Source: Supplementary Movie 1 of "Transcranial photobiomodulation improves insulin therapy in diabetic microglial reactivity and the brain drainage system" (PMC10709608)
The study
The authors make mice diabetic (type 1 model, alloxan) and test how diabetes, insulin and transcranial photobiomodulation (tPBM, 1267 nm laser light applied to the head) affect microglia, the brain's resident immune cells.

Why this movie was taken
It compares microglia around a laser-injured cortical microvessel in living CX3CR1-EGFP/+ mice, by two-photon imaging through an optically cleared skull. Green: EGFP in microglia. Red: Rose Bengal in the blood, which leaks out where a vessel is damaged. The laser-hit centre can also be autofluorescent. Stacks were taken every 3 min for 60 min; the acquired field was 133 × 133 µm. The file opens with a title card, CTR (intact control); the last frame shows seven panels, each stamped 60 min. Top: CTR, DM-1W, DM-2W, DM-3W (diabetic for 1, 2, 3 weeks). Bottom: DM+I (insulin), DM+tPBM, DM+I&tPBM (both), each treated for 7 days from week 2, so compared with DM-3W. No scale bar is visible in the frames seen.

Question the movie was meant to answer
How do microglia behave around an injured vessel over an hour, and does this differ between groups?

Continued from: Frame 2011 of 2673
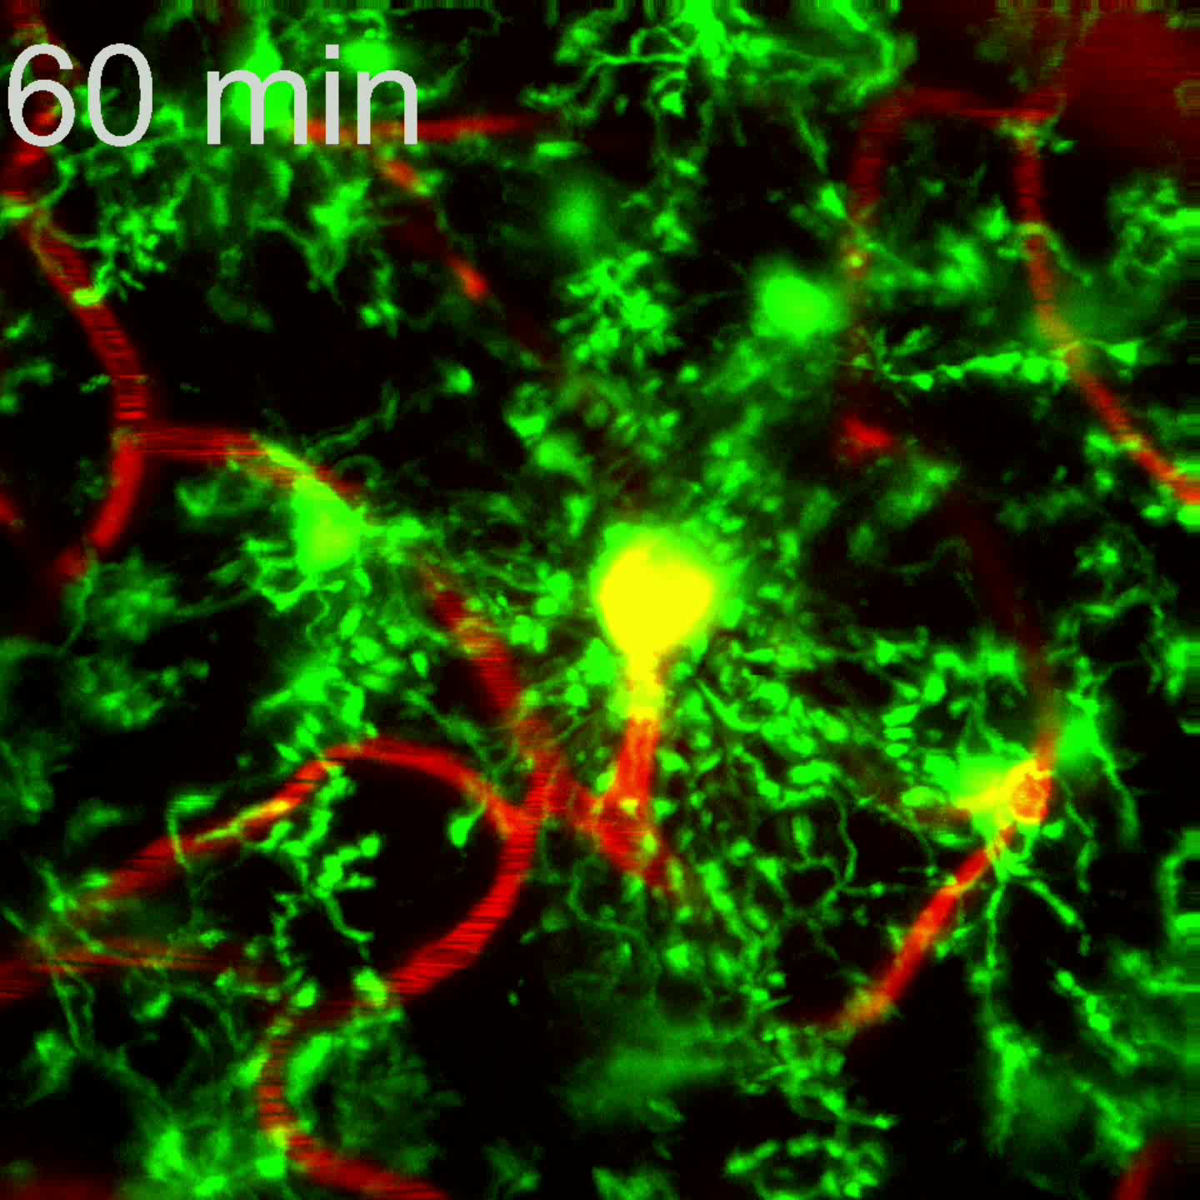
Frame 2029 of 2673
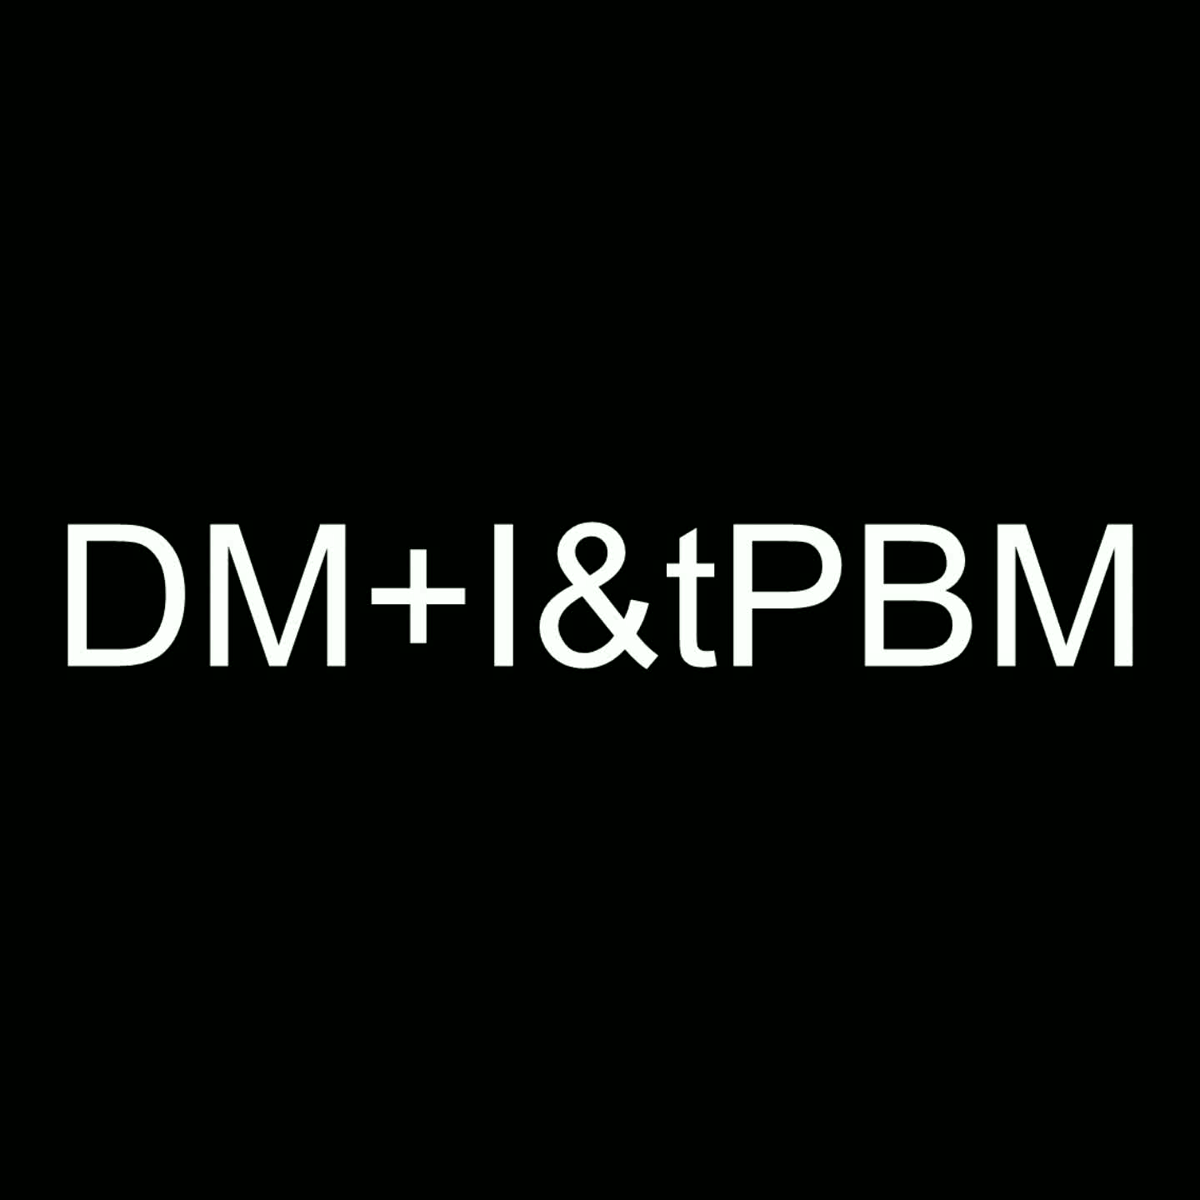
The microglia in the tPBM-treated animal show no further change, because their 60 min image is simply held. That endpoint qualifies my "all sides": a tight sheath covers the burn and its neck, but most of the dense process tips lie below it and toward the juxtavascular cell, while the tissue to the right and above right holds few. Supply may differ with where neighbouring cells sit, or come from other depths.

The movie now switches to a diabetic animal given both insulin and tPBM, with no cell visible yet. Insulin should relieve the high glucose, while tPBM probably acts on oxidative signalling or fluid clearance, so the two could add if they ease different limits on microglia. Each alone averaged about 0.7–0.8 µm/min, still below the control's roughly 1.1, so there is room for improvement. A combined benefit might show as faster tips, a shorter onset lag or a more even collar, though a single animal could not prove synergy.

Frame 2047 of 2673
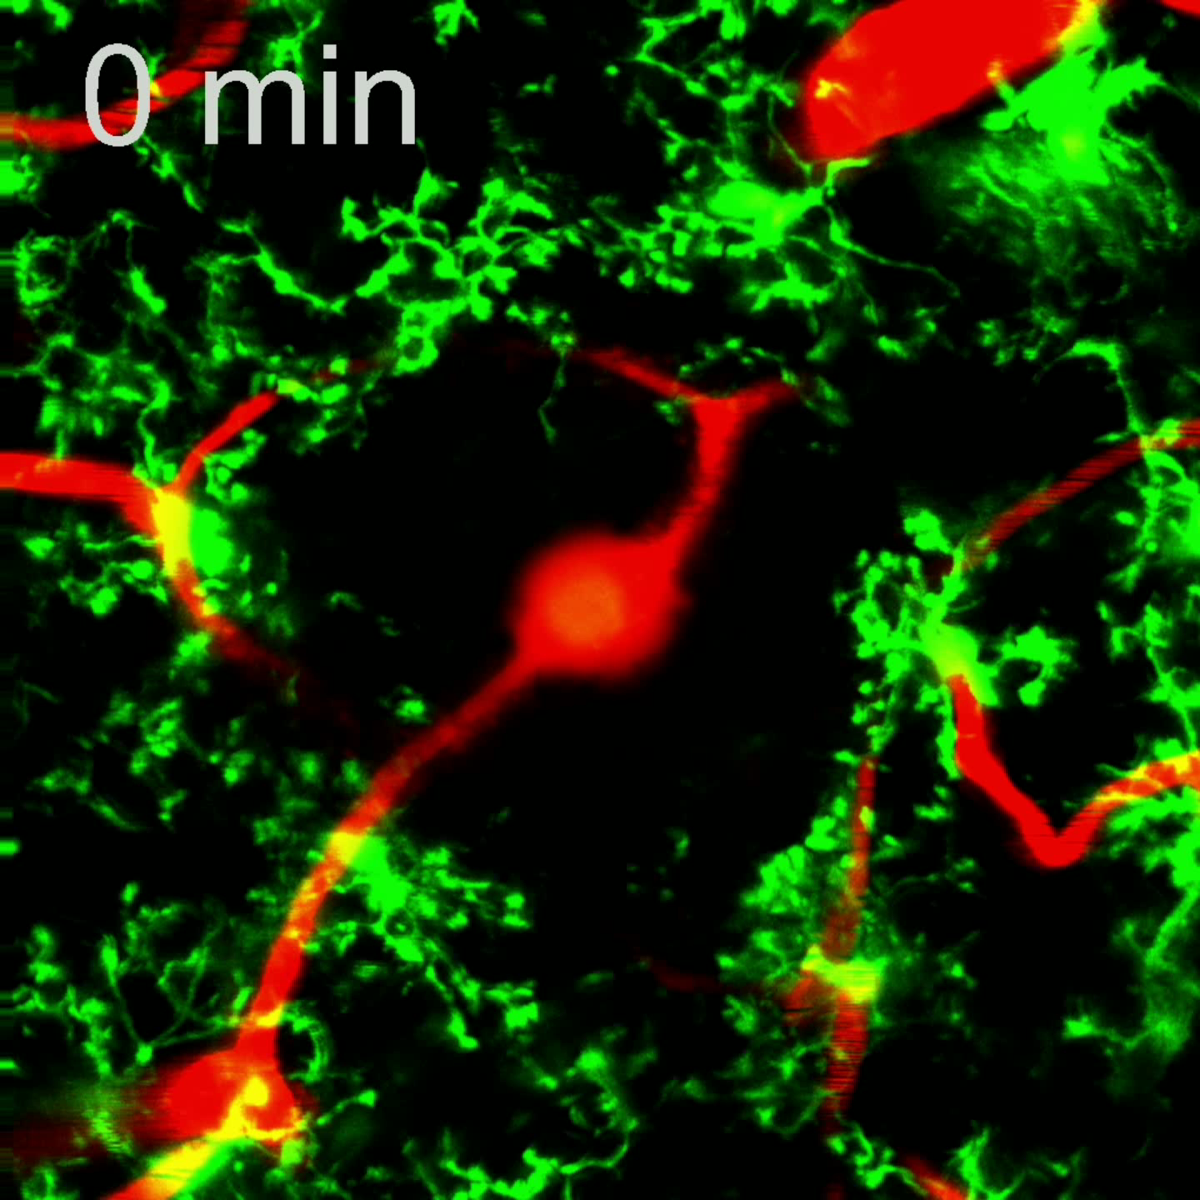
Microglia in this animal, given both insulin and tPBM, ring a wide EGFP-poor zone and look poised to respond, but few processes have entered it. Rounded knobs crowd the lesion-facing side of the cell to the right of the burn, suggesting early P2Y12-type sensing, although similar knobs on its far side mean it is not yet clearly polarised. One thin process hangs into the zone from above. Several cell bodies abut capillaries, including one on the injured vessel itself, whose wall might guide processes to the burn.

Rose Bengal fills a bounded bulge and both adjoining arms without a plume, suggesting contained leakage or a ballooned wall. The dimmer lower arm may be constricted, while red-cell bands suggest neighbouring capillaries remain perfused. The faint, smooth green-channel core precedes contact, so it is probably autofluorescence.

Most leading tips lie about 17–28 µm away. At the single-treatment speeds, contact should begin by 20–30 min and spread by 40; earlier arrival or a more even collar would suggest added benefit.

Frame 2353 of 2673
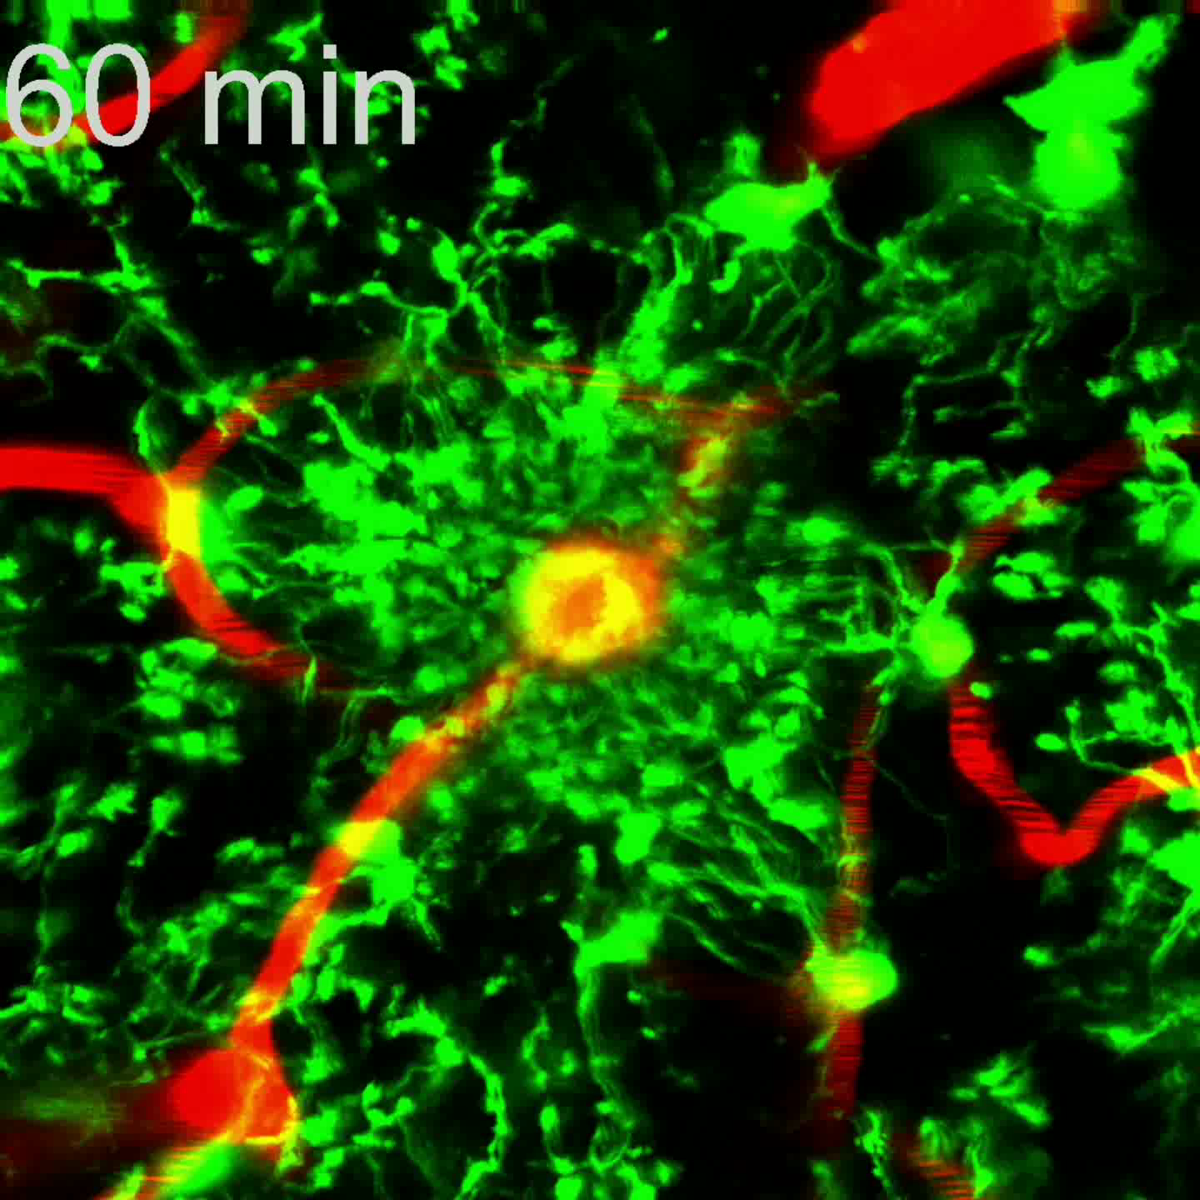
Microglia in the doubly treated animal build the most even collar so far, and their tips set off early. The knobbed front advances about 10 µm in the first 9 min and is about 10 µm from the burn by 15 min, a rate near 1.1 µm/min that matches the control and is about twice that of either single treatment over the same period. It then slows, closing to about 4 µm by 27 min and making clear contact between 30 and 39 min, no sooner than with either treatment alone; the wide dye bulge may hide the earliest contacts. A shorter onset lag is the form of added benefit I had suggested, but one animal cannot show that the treatments add.

Nearly every neighbouring cell contributes: bodies stay in place, combs of stalks fan inward, and the cell to the right, earlier unpolarised, loses most far-side knobs. The core's glow rises only slowly through 30 min, speckles at its rim by 39 min and becomes a ring by 51 min, consistent with early autofluorescence followed by EGFP process wrapping.

Dye fades in the upper arm, probably through occlusion, and processes appear to coat it by 60 min. The streaked arc beyond its branch point appears continuous from 9 min, perhaps from restored bypass flow or focal drift. No broad plume forms.

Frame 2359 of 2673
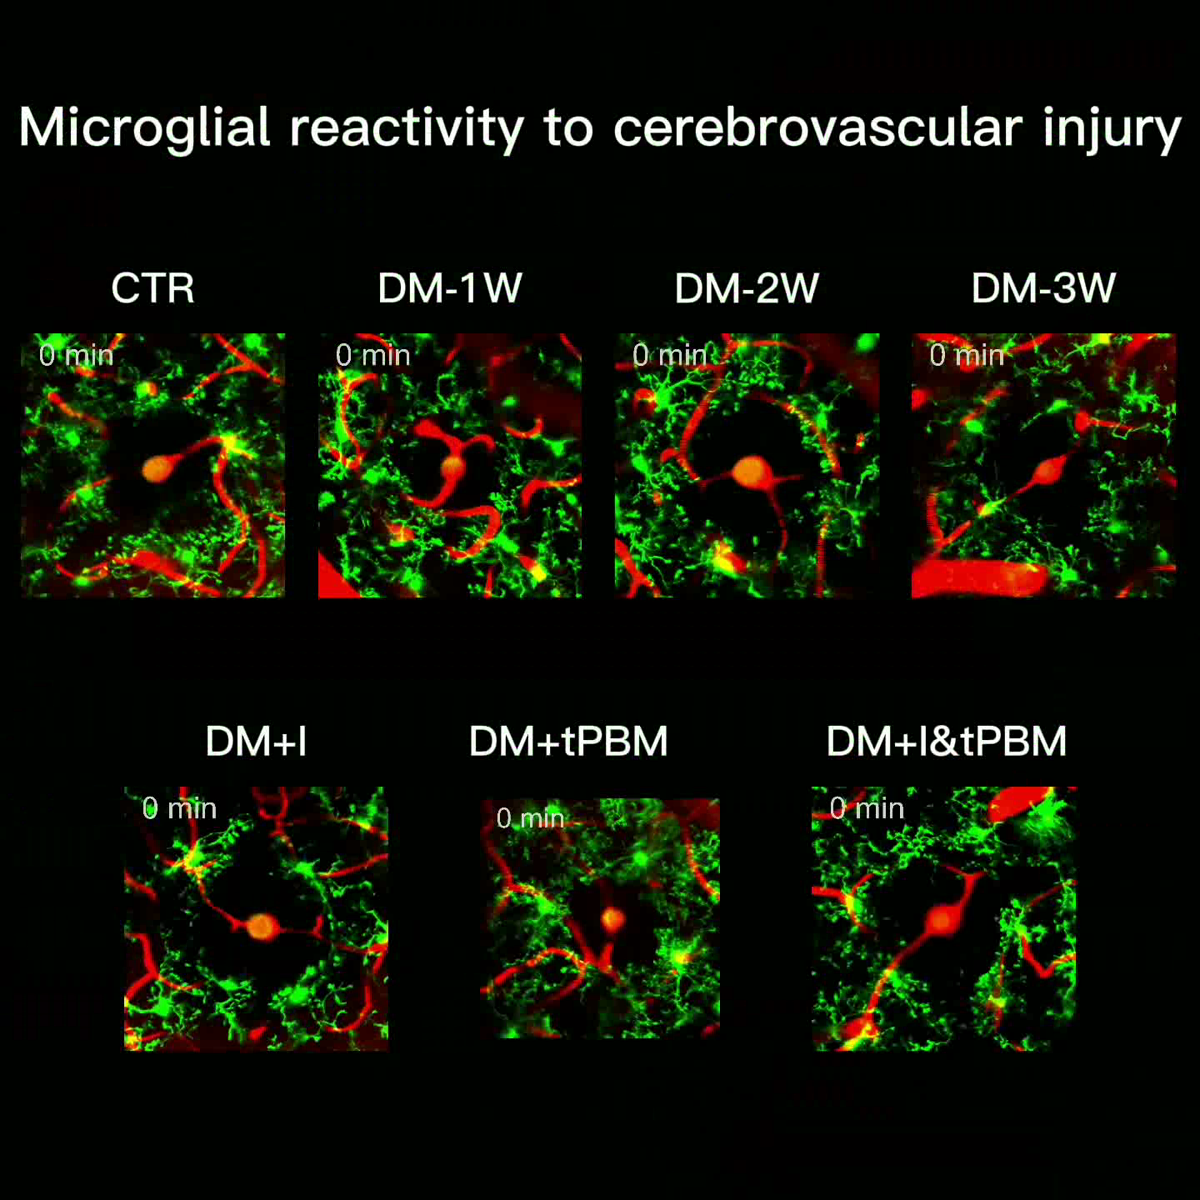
The microglia of all seven animals are shown again side by side at 0 min, so no new biology has occurred, but their starting points can now be compared directly. Every lesion sits in an EGFP-poor zone, and no group starts with processes already against the burn, so later contact reflects a response within the hour.

The injuries are not matched. The two-week animal has the largest core, and its tips start about 26 µm away, as they do in the insulin and doubly treated animals. The tPBM animal has a small core with tips about 20–22 µm away, so a shorter path probably helped it against those groups, but not against three-week diabetes, where the distance is much the same. Its panel is also drawn about 10% smaller, so its distances and speed may be overestimated by that much. Advance speed is therefore fairer than arrival time.

The three-week core shows little green-channel signal, perhaps a milder burn releasing less ATP/ADP. Yet the similarly dim core in the doubly treated animal and the small tPBM core both drew faster processes. This weakens, without excluding, a smaller damage source as the reason for the slow three-week response. Rose Bengal remains bounded in every panel, so differences in early gross leakage are unlikely to explain the contrast.

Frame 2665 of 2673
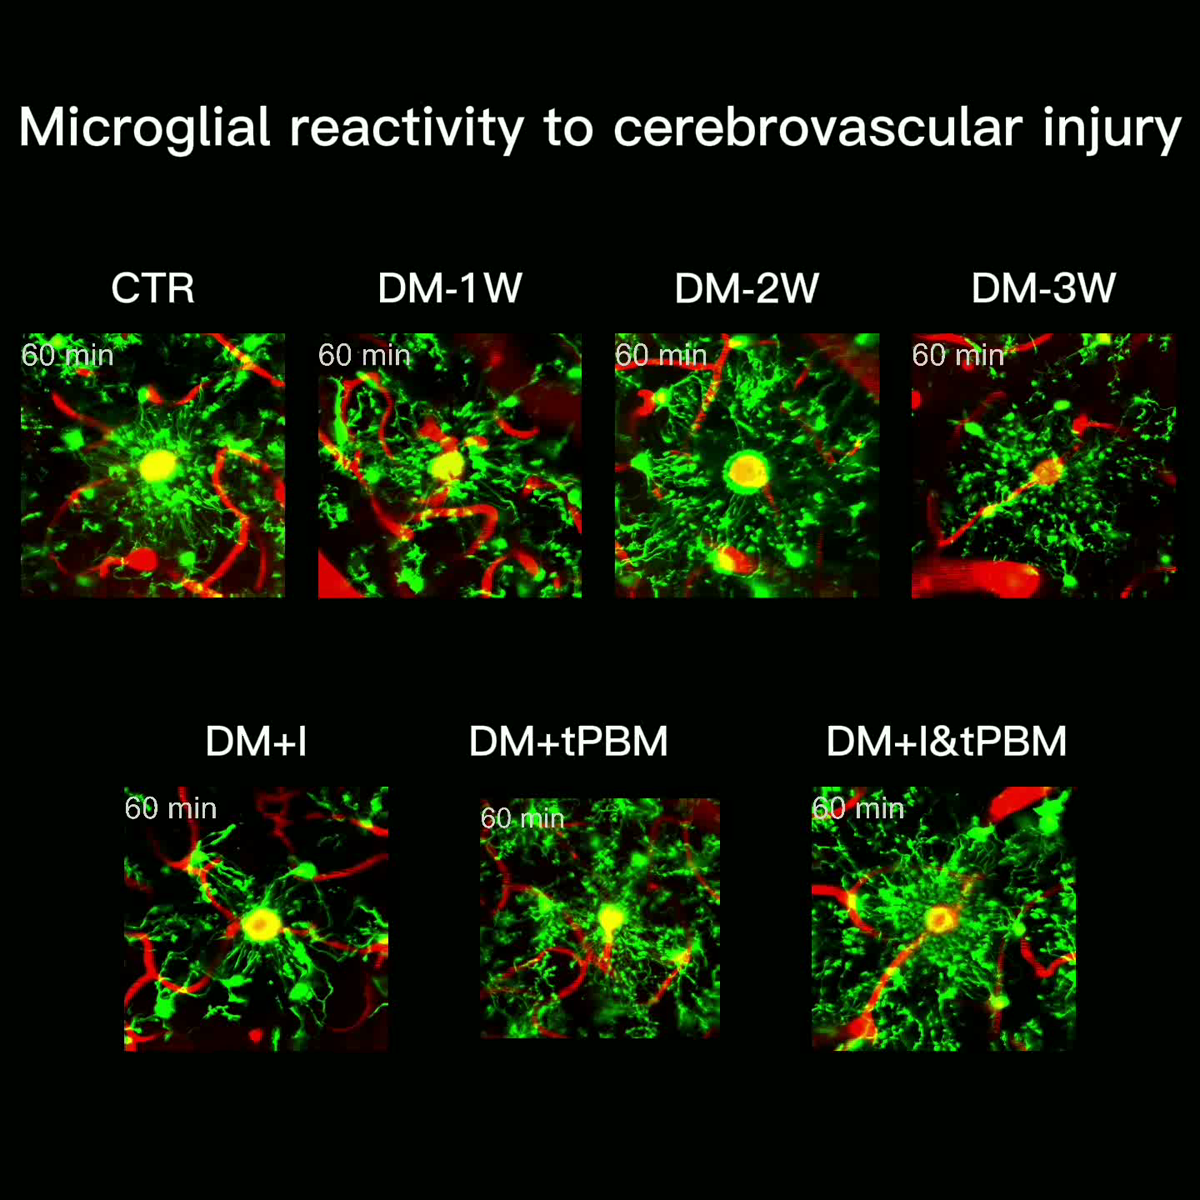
Seen on a shared clock, microglia in all seven animals give the same response, with processes converging while cell bodies stay in place, and it is weakest in untreated three-week diabetes. Control tips surround the burn within about 21–24 min and one-week tips by about 33–36 min, over a path no longer. Two-week tips rim it by 33–39 min, whereas at three weeks a gap persists at 39 min and closes only late. The delay thus grows with diabetes, and most between two and three weeks. The three-week endpoint, a field of separate rounded tips with little wrapping, resembles an earlier control stage. This suggests slowed chemotaxis or extension, probably through weaker P2Y12 signalling or cytoskeletal drive, rather than lost sensing.

Insulin, tPBM and the combination all finish with more consolidated collars, most evenly supplied with both. The combination's tips advance as early as the control's over the first 15 min, then slow, so tPBM's collar closes first, over the shortest path. Core brightness is a poor ranking measure because autofluorescence contributes.

Rose Bengal stays bounded even where wrapping is late, so clotting probably contains the acute leak and microglia reinforce it. These are the same single animals replayed, so the treatment effect remains suggestive here.

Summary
The system is the cortical neurovascular unit: a capillary wall that holds plasma in, and microglia that patrol around it. From other work, damaged cells release ATP/ADP, and microglia use P2Y12 to steer processes toward it and help close the leak (PMC7915979). In all seven animals, the burn at 0 min sits in a zone almost empty of EGFP. Microglia then send swollen-tipped processes inward while their cell bodies stay in place, so the repair response is process extension rather than cell migration.

Control tips surround the burn by about 21 min, one-week diabetic tips by about 33–36 min, and two-week tips by 33–39 min after a slow start. Three-week tips line the zone by 9–18 min but first touch near 45–48 min. Insulin-treated microglia make contact from about 30 min, tPBM-treated from 27–30 min, and doubly treated between 30 and 39 min. Processes then thicken and wrap the core. Rose Bengal forms no broad plume, so clotting probably contains the leak early.

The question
Microglia converge on the injured vessel and build a collar of processes within the hour, but the movie answers the group comparison only partly. The shared behaviour is clear (frames 349, 679 and 2665). Three-week diabetes gives the weakest response, averaging about 0.4 µm/min against roughly 1.1 µm/min in control, and many tips remain separate at 60 min (frames 1045, 1345 and 2665). One-week tips already average only 0.6–0.7 µm/min over a path no longer than the control's (679), and two-week tips about 0.75 with the lag included (1015). Insulin- and tPBM-treated animals average about 0.7–0.8 µm/min and form denser collars than at three weeks (1681 and 2011), so they lie between control and untreated three-week diabetes. The combination starts as fast as the control, about 1.1 µm/min for 15 min, and looks most even, but slows before contact and does not arrive sooner (2353). Because treatment began at week 2, and the insulin curve resembles the two-week animal's, protection from further decline fits as well as restoration. Each group is one animal and one burn, with unmatched burn and zone sizes, focal drift, core autofluorescence and a tPBM panel drawn about 10% smaller, so the treatment benefit is suggestive.

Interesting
First, onset and speed may fail separately: two-week tips start late and then move at about 0.9 µm/min, whereas three-week tips start late and then creep at about 0.5. The doubly treated tips show almost no lag. Sensing or early signalling might weaken before the extension machinery does, although the slow one-week advance does not fit a simple sequence. Confidence is low; tracking tips in 3D across many size-matched burns, plus a focal ATP pipette, would separate damage signal from cell response.

Second, dye stays bounded before microglia arrive, even at three weeks, and some injured branches lose dye. Only the control gathers a very faint haze around the burn within 12 min, no brighter than its background, and the insulin animal's dye shell widens locally. Clotting could be the first seal. Rose Bengal is itself a photosensitiser, so laser light might promote thrombosis. Confidence is moderate for early containment and low for its cause; a non-photosensitising plasma dye, platelet labelling and microglial depletion would test it.

Third, responding microglia thin their far-side arbors, and the doubly treated cell beside the burn loses its bushy far-side branch by about 30 min, suggesting that repair costs local surveillance. Confidence is moderate, because depth shifts can mimic retraction. Full-volume tracing, followed by a second distant burn, would show whether coverage really drops.

